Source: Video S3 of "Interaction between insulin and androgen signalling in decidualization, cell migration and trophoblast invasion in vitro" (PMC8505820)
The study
The authors take primary human endometrial stromal cells from healthy volunteers, decidualize them in culture with MPA and db-cAMP, with or without insulin and/or androgens, and test decidualization markers, cell size, cell migration and trophoblast invasion.

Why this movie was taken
It is the DHT-alone condition of a four-condition co-culture invasion assay (the others: no added hormone, insulin, insulin plus DHT). A confluent stromal layer was decidualized for 6 days with 1 µM DHT (dihydrotestosterone, an androgen). The medium was then changed, and one spheroid made from 3,000 HTR-8/SVneo cells (a first-trimester trophoblast line) was placed on top; no decidualization agents or hormones were present during filming. Single panel, label-free phase contrast, IncuCyte S3, 4x objective. The printed clock runs from 0 to 24 h (the methods describe a 16 h assay); about 25 distinct frames suggest roughly one per hour. Scale bar 400 µm.

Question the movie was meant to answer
How do the spheroid and the area it occupies on the DHT-treated decidualized stromal layer behave over time?

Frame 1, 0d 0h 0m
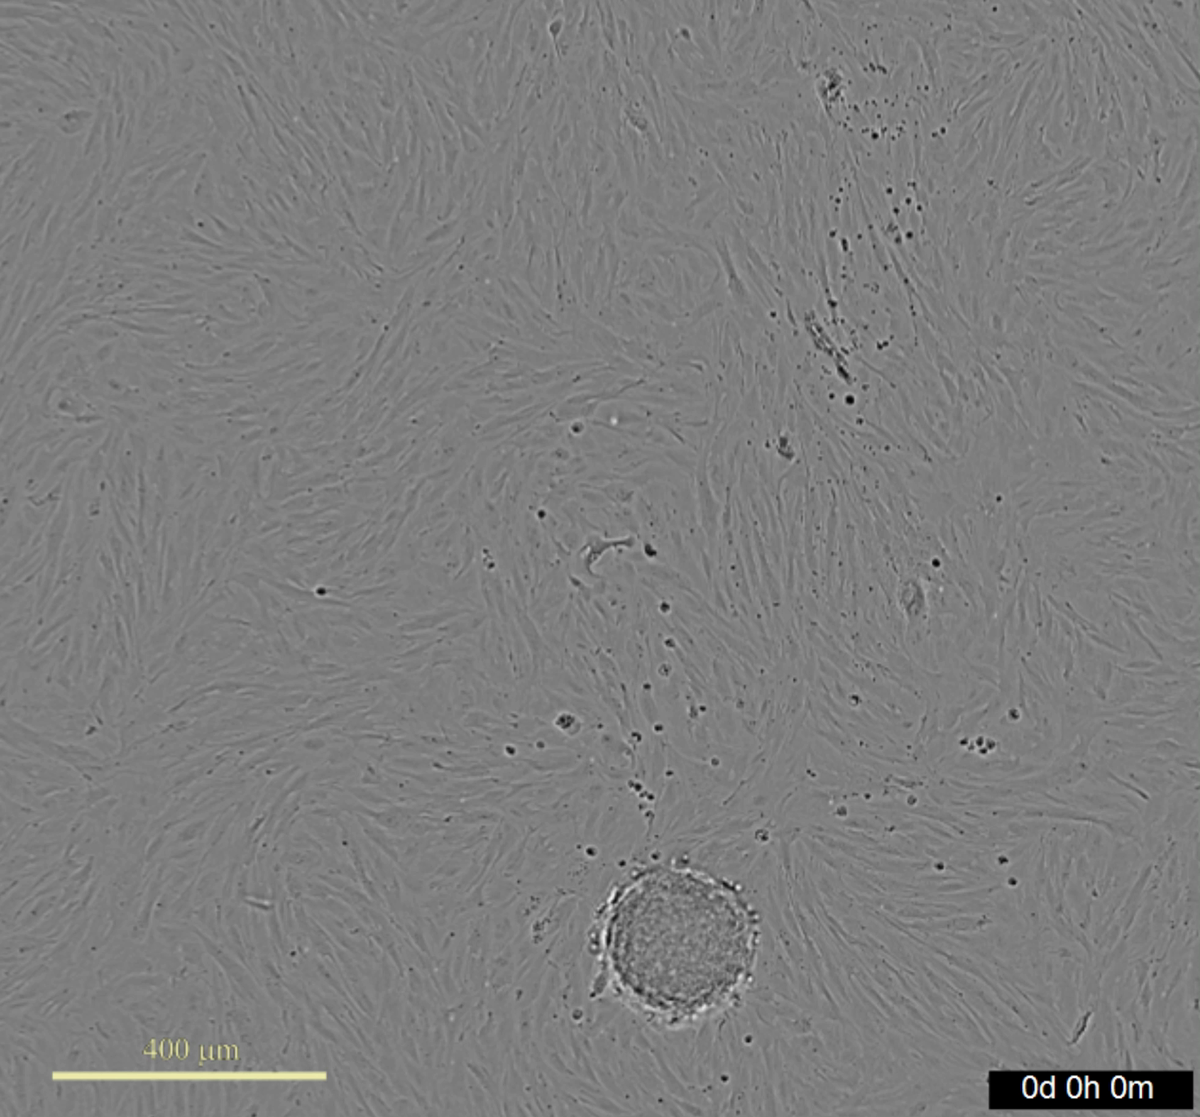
This culture rebuilds the embryo–uterus interface in two parts: maternal endometrial stromal cells as the bed, and a ball of HTR-8/SVneo trophoblasts standing in for the embryo's invasive outer cells. In the uterus, progesterone and cAMP turn stromal fibroblasts into decidual cells, which remodel their matrix and secrete factors that both admit and restrain trophoblast. Trophoblasts advance by adhering to matrix and stromal cells, degrading matrix with proteases and crawling between their neighbours, and decidual cells can themselves move aside. Because DHT is gone from the medium, the assay asks what six days of androgen exposure left behind in the stroma.

At the start the stroma is a continuous sheet, its cells packed side by side in swirling, locally aligned domains. Most still look slender rather than broad and polygonal, so decidual shape change appears incomplete here, though shape alone cannot grade differentiation. The trophoblasts remain a compact, nearly round spheroid about 230–240 µm across; its smooth outline suggests that cell–cell cohesion still dominates over spreading. Small rounded cells cling to its rim, probably loosely attached or dying trophoblasts, and no outgrowth onto the stroma is visible. The dark, round particles scattered elsewhere are probably dead cells or debris.

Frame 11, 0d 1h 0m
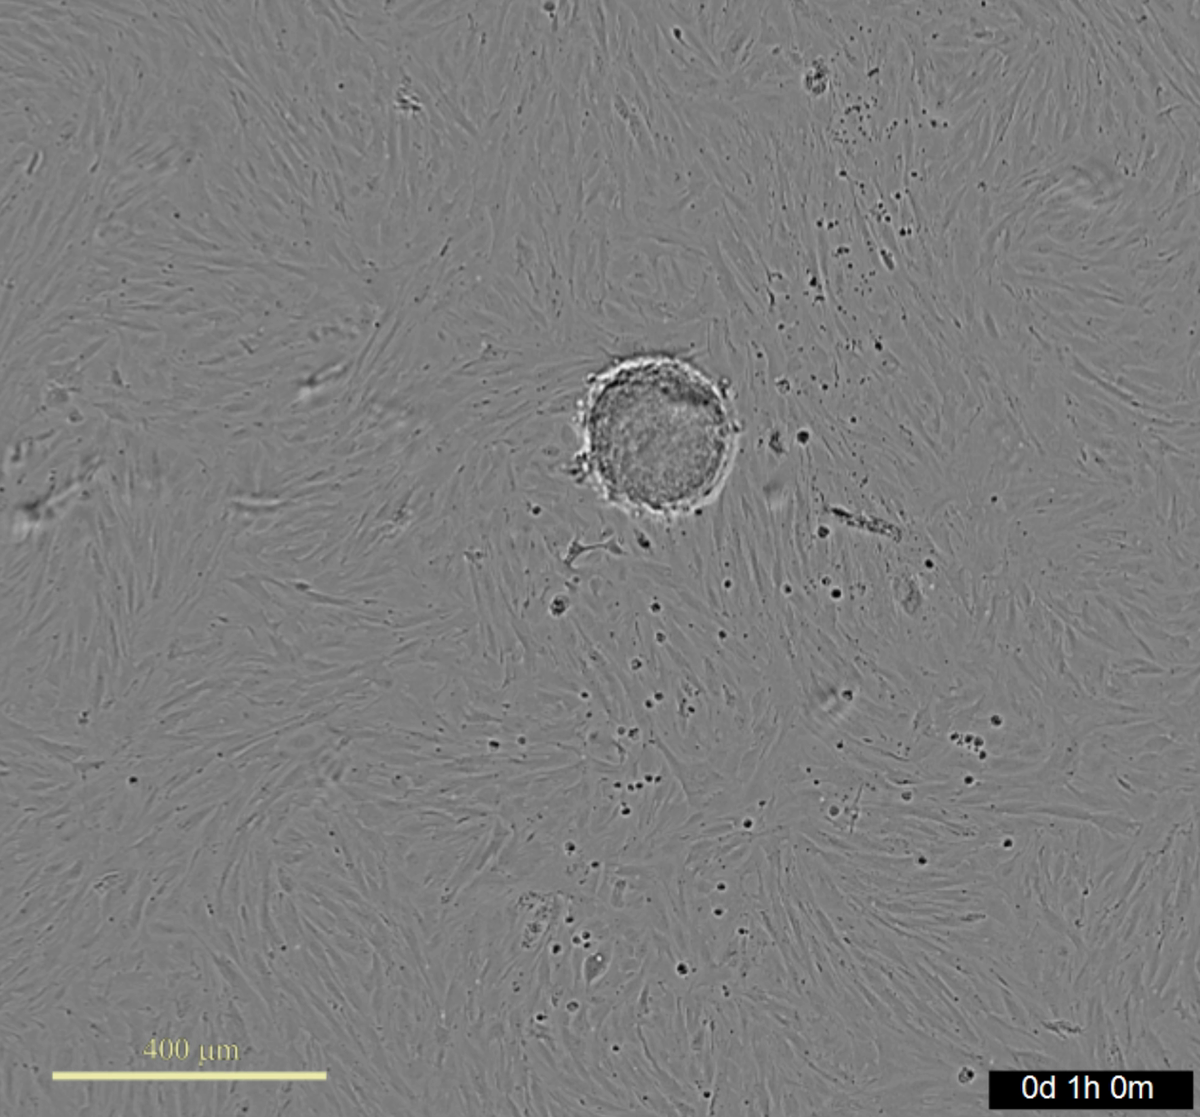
The trophoblast spheroid has not yet anchored to the stroma. It now sits roughly 740 µm from where it rested an hour ago, while the branched stromal cell beside its new position and the surrounding swirls have barely shifted, so the spheroid moved over the layer. Crawling cells typically cover tens of micrometres an hour, so it was probably carried passively, by rolling or drifting with moving medium. Any early adhesions, for example integrins binding matrix, must have been too few or too weak to hold it.

The spheroid stays round and about the same size, so its internal cohesion survived the move. A small clump at its rim could be loose or dying cells, or a first contact; one frame cannot tell. Where it had rested, the stromal sheet is continuous, with no gap or trophoblast colony. One plump, dark cell about 40 µm long and several small rounded bodies lie where its edge had been. The plump cell may be a stromal cell lifted by the contact or a shed trophoblast, so the first contact left little behind and no clear invasion. Spreading area should therefore be judged only once the spheroid stays put.

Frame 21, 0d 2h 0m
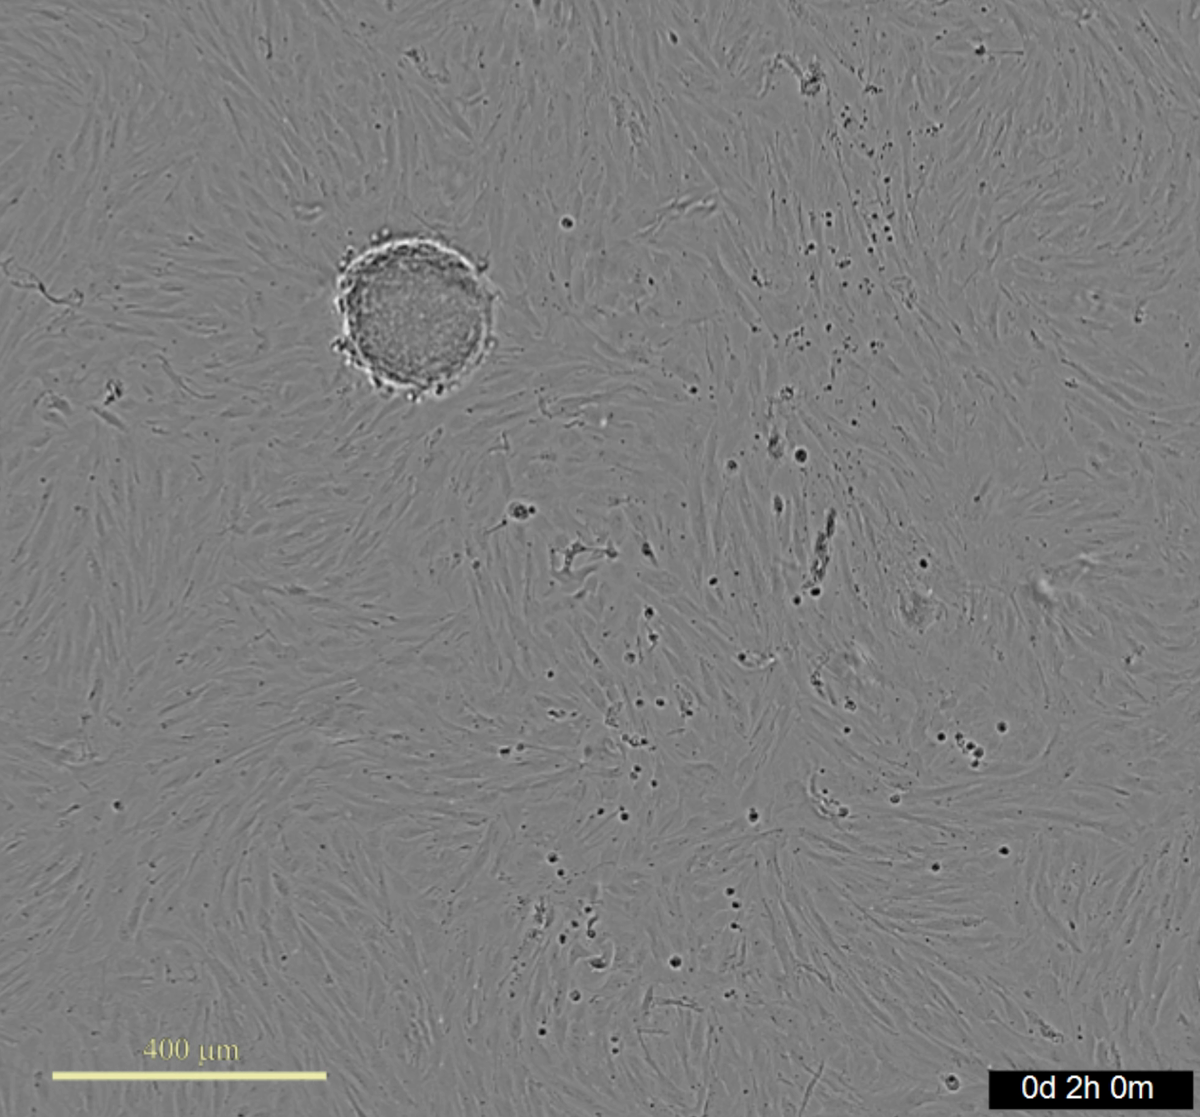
The trophoblast spheroid is still not anchored. It has moved again, by about 390 µm, while the branched stromal cell it lay beside stays nearly in place and only reshapes its processes. That is still too far in an hour for a crawling multicellular ball, so it was probably carried passively. A dark, elongated aggregate also swung round and shifted while other particles stayed put, which fits loose material being nudged by medium. The step is shorter than the last, but two intervals cannot show that adhesion is strengthening.

The stroma the spheroid left is continuous, with no visible trophoblasts left behind, which weakens the idea that the rim clump was a firm first contact. The spheroid stays about 220–230 µm across and round, so cell–cell cohesion still outweighs attachment to the stroma. The small rounded bodies around its rim are probably loose cells or blebs, since none has flattened or extended onto the layer. Spreading has not started.

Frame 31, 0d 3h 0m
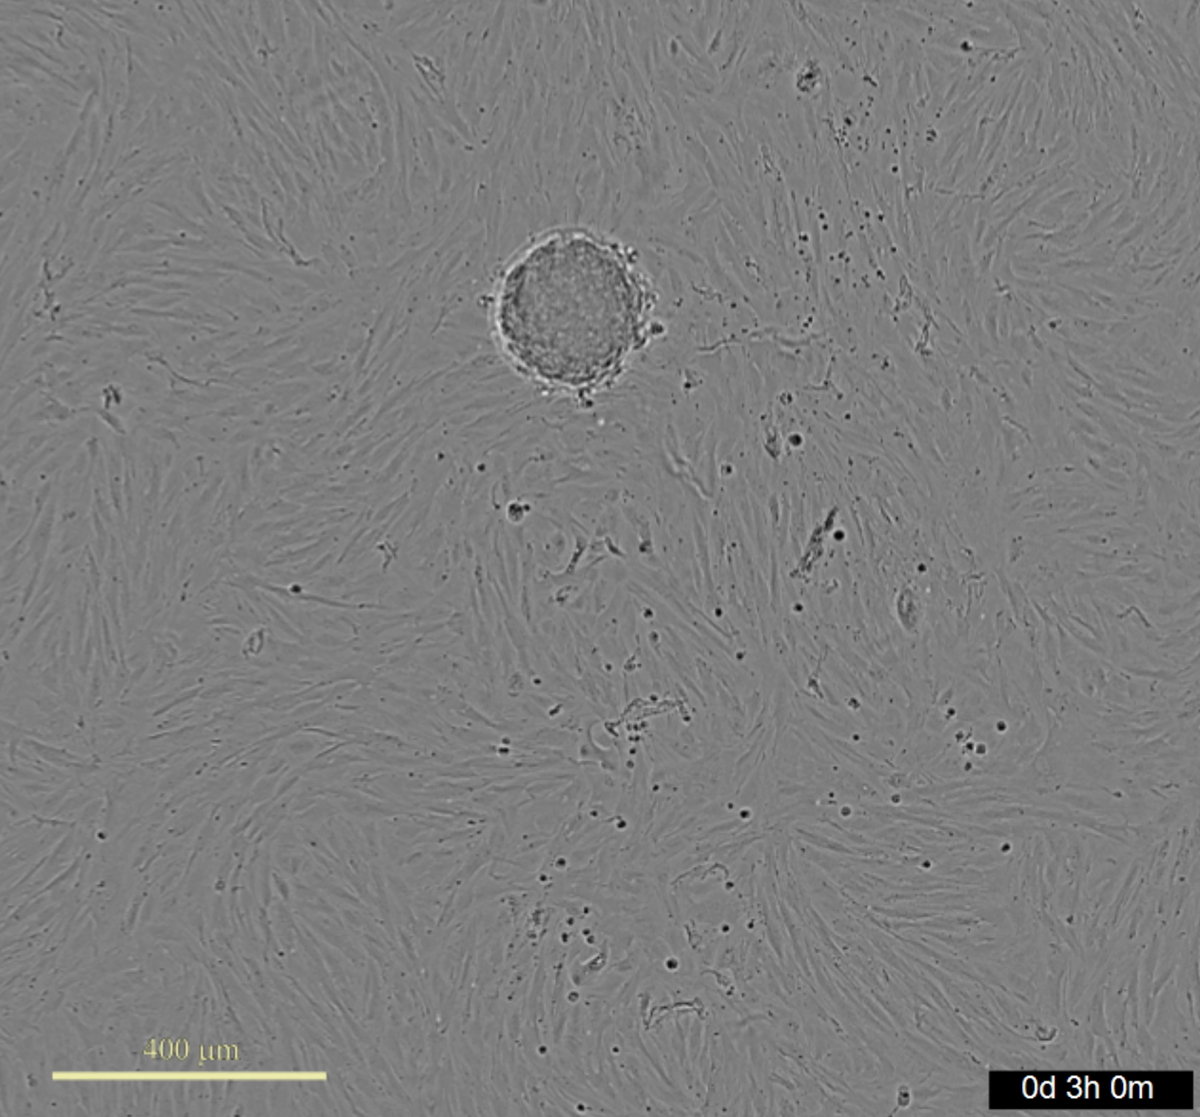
The trophoblast spheroid is still not held by the stroma, but it is travelling less far: about 230 µm this hour, roughly its own diameter, after about 740 and 390 µm. Three shrinking steps could mean that adhesions are beginning to resist movement, but settling medium would give the same trend. Loose thread-like material also shifted across the layer, while the branched stromal cell and the rounded cell near it kept their places, so passive transport remains the likelier cause. The small bodies on the spheroid's rim are now distributed differently, which fits rolling, though some may simply have come loose or moved.

The spheroid remains round and about 220 µm across, and no flattened trophoblasts extend from it, so cohesion still dominates and its contact area is not visibly growing. The stromal sheet it left is again continuous and free of trophoblasts. The branched stromal cell changed shape without travelling, showing that the stroma is active locally even though no invasion has begun.

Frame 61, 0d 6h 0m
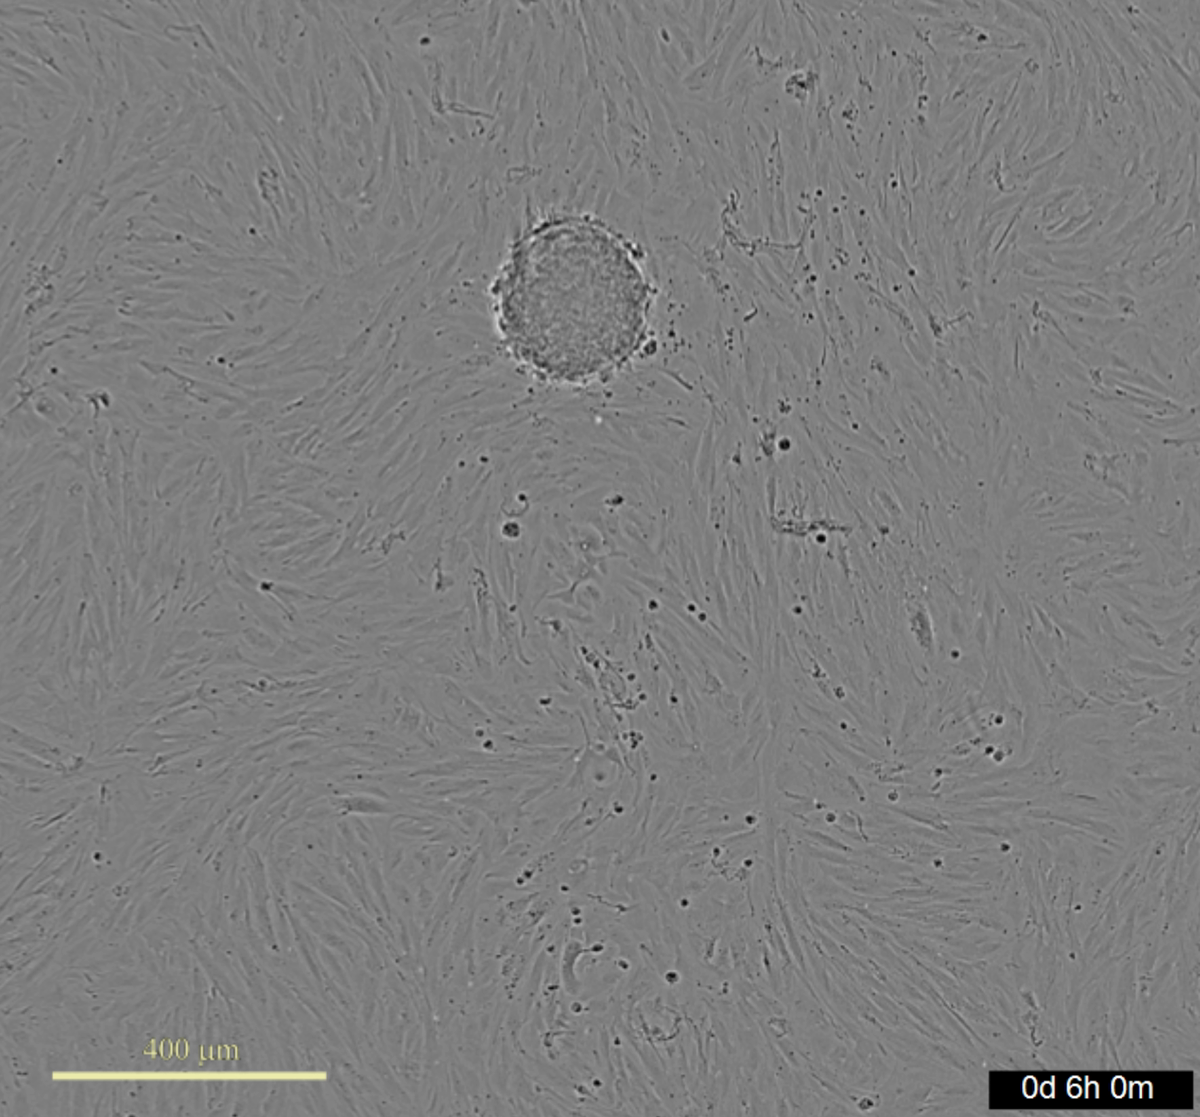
The trophoblast spheroid has stopped wandering, so it has probably anchored to the stroma. Over three hours it shifted only about 15–20 µm, compared with 230 µm in the single hour before. A small bump on its rim keeps the same bearing throughout, which argues against rolling. Loose threads and the elongated aggregate still bend and swing nearby, so calmer medium alone explains the stop less well. Integrin binding to stromal cells or their matrix is the likely hold, though these images cannot show it.

Attachment has not yet become invasion. The spheroid remains round, about 230–240 µm across, only marginally wider than at 3 h. By 6 h its upper rim looks rougher, with fine short projections that could be trophoblast protrusions beginning to probe the layer, or stromal edges beneath it.

The stroma around it stays continuous. The branched stromal cell gradually loses contrast while reshaping its processes, probably flattening into the sheet.

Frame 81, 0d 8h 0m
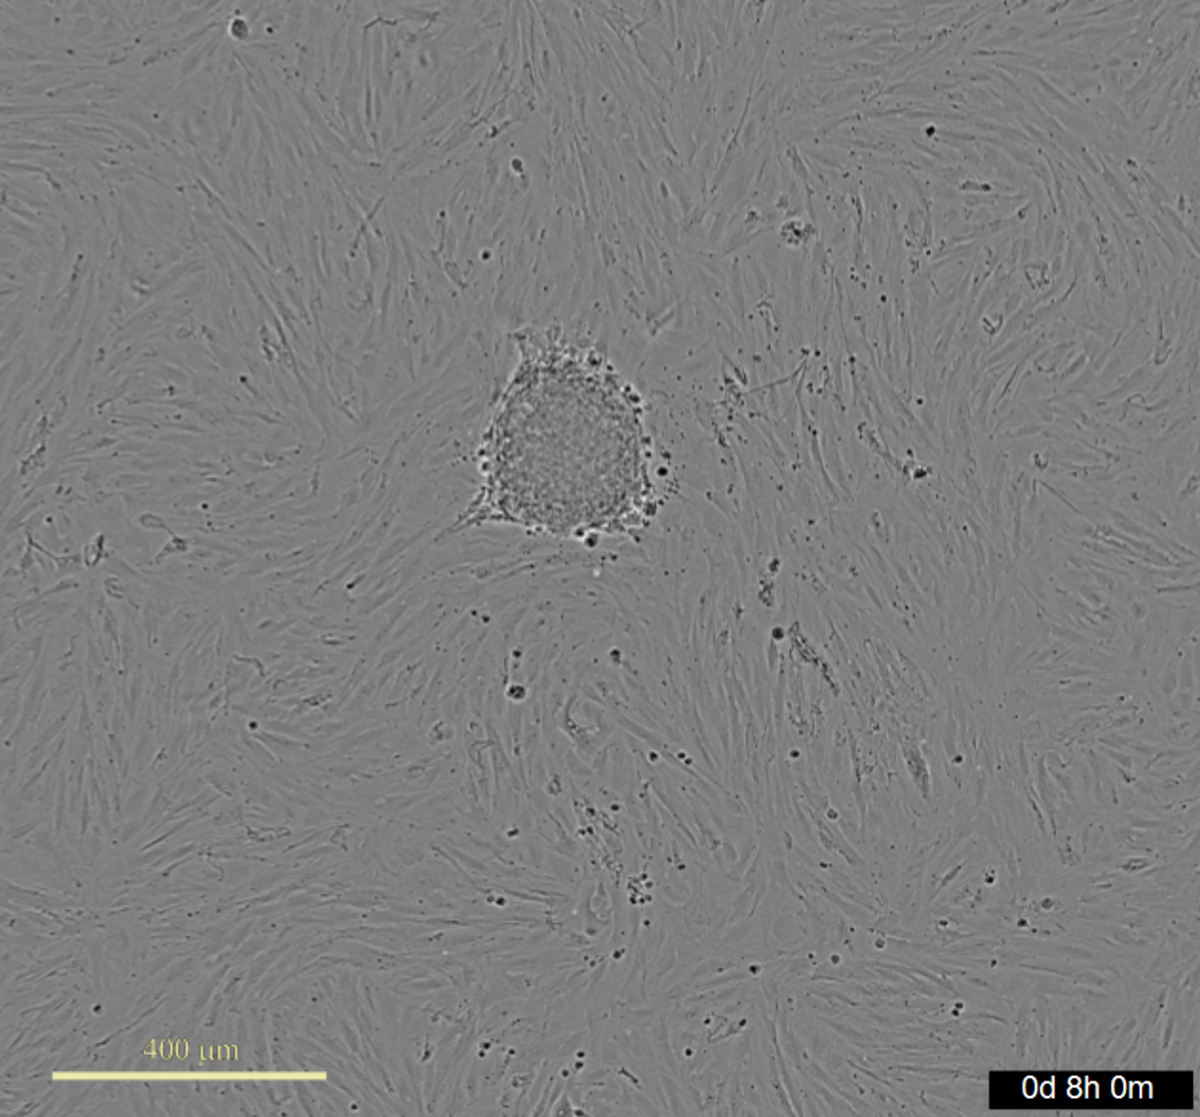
The trophoblasts have begun to spread out of the spheroid onto the stroma, so firm anchorage is now giving way to outgrowth. The fine projections seen at 6 h along the upper rim lengthened slightly by 7 h. By 8 h they form an irregular fringe reaching roughly 50–60 µm beyond the dense core, which supports their being trophoblast protrusions. A second, pointed extension appeared at the lower left only in the last hour. The spheroid kept its place relative to stromal landmarks; the whole field shifted.

The core stays about 240 µm across, so rim cells are probably loosening from their neighbours and pulling forward on new matrix adhesions while the interior stays cohesive. Outgrowth is uneven: the lower-left point runs along the local stromal grain, whereas the lower edge, where stromal cells lie tangentially, advances little. This hints at contact guidance. Phase contrast cannot show whether these cells crawl over the stroma or between its cells, and no stromal clearing is visible yet.

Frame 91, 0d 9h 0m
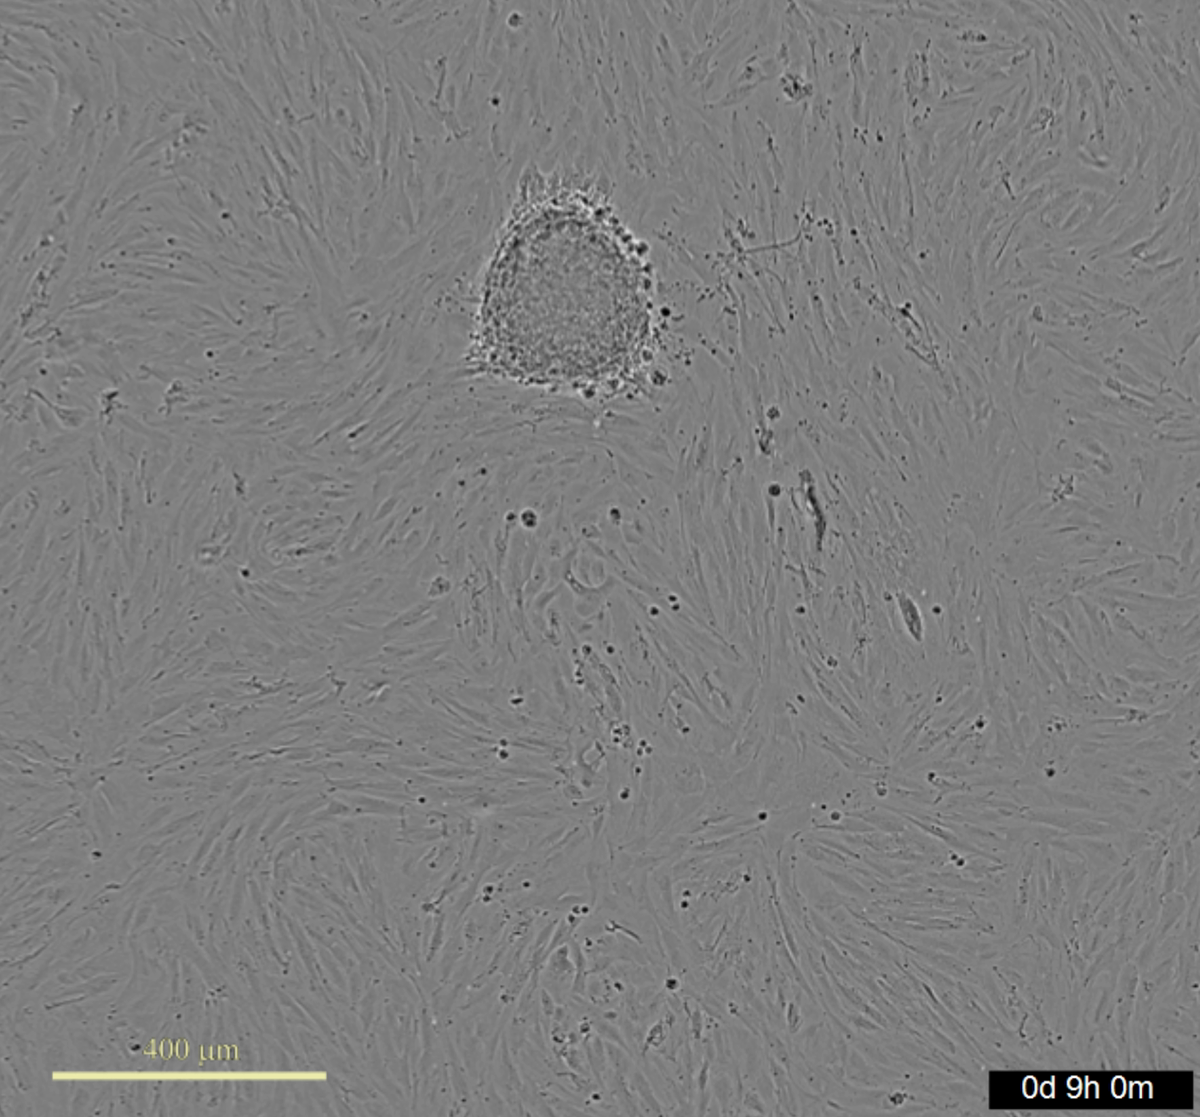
The trophoblasts are now loosening into a spreading margin around the spheroid, not just sending out isolated protrusions. A paler, granular belt has appeared outside the dense core along the top and sides, probably rim cells flattening as they swap some cell–cell contacts for adhesion to the layer. The cell mass has widened by roughly 10%, while the spheroid kept its place among stromal landmarks; only the imaged field jumped.

The upper fringe is now a comb of fine, near-parallel projections, perhaps 15–20 µm longer than an hour ago and following the stromal grain there. The lower edge has flattened against tangential stromal cells with little advance, so contact guidance looks more likely. The lower-left point did not lengthen: its tip blunted while its base filled in, as if cell bodies moved up behind a stalled protrusion. The stroma remains continuous right up to the margin, so no clearing or penetration is evident yet.

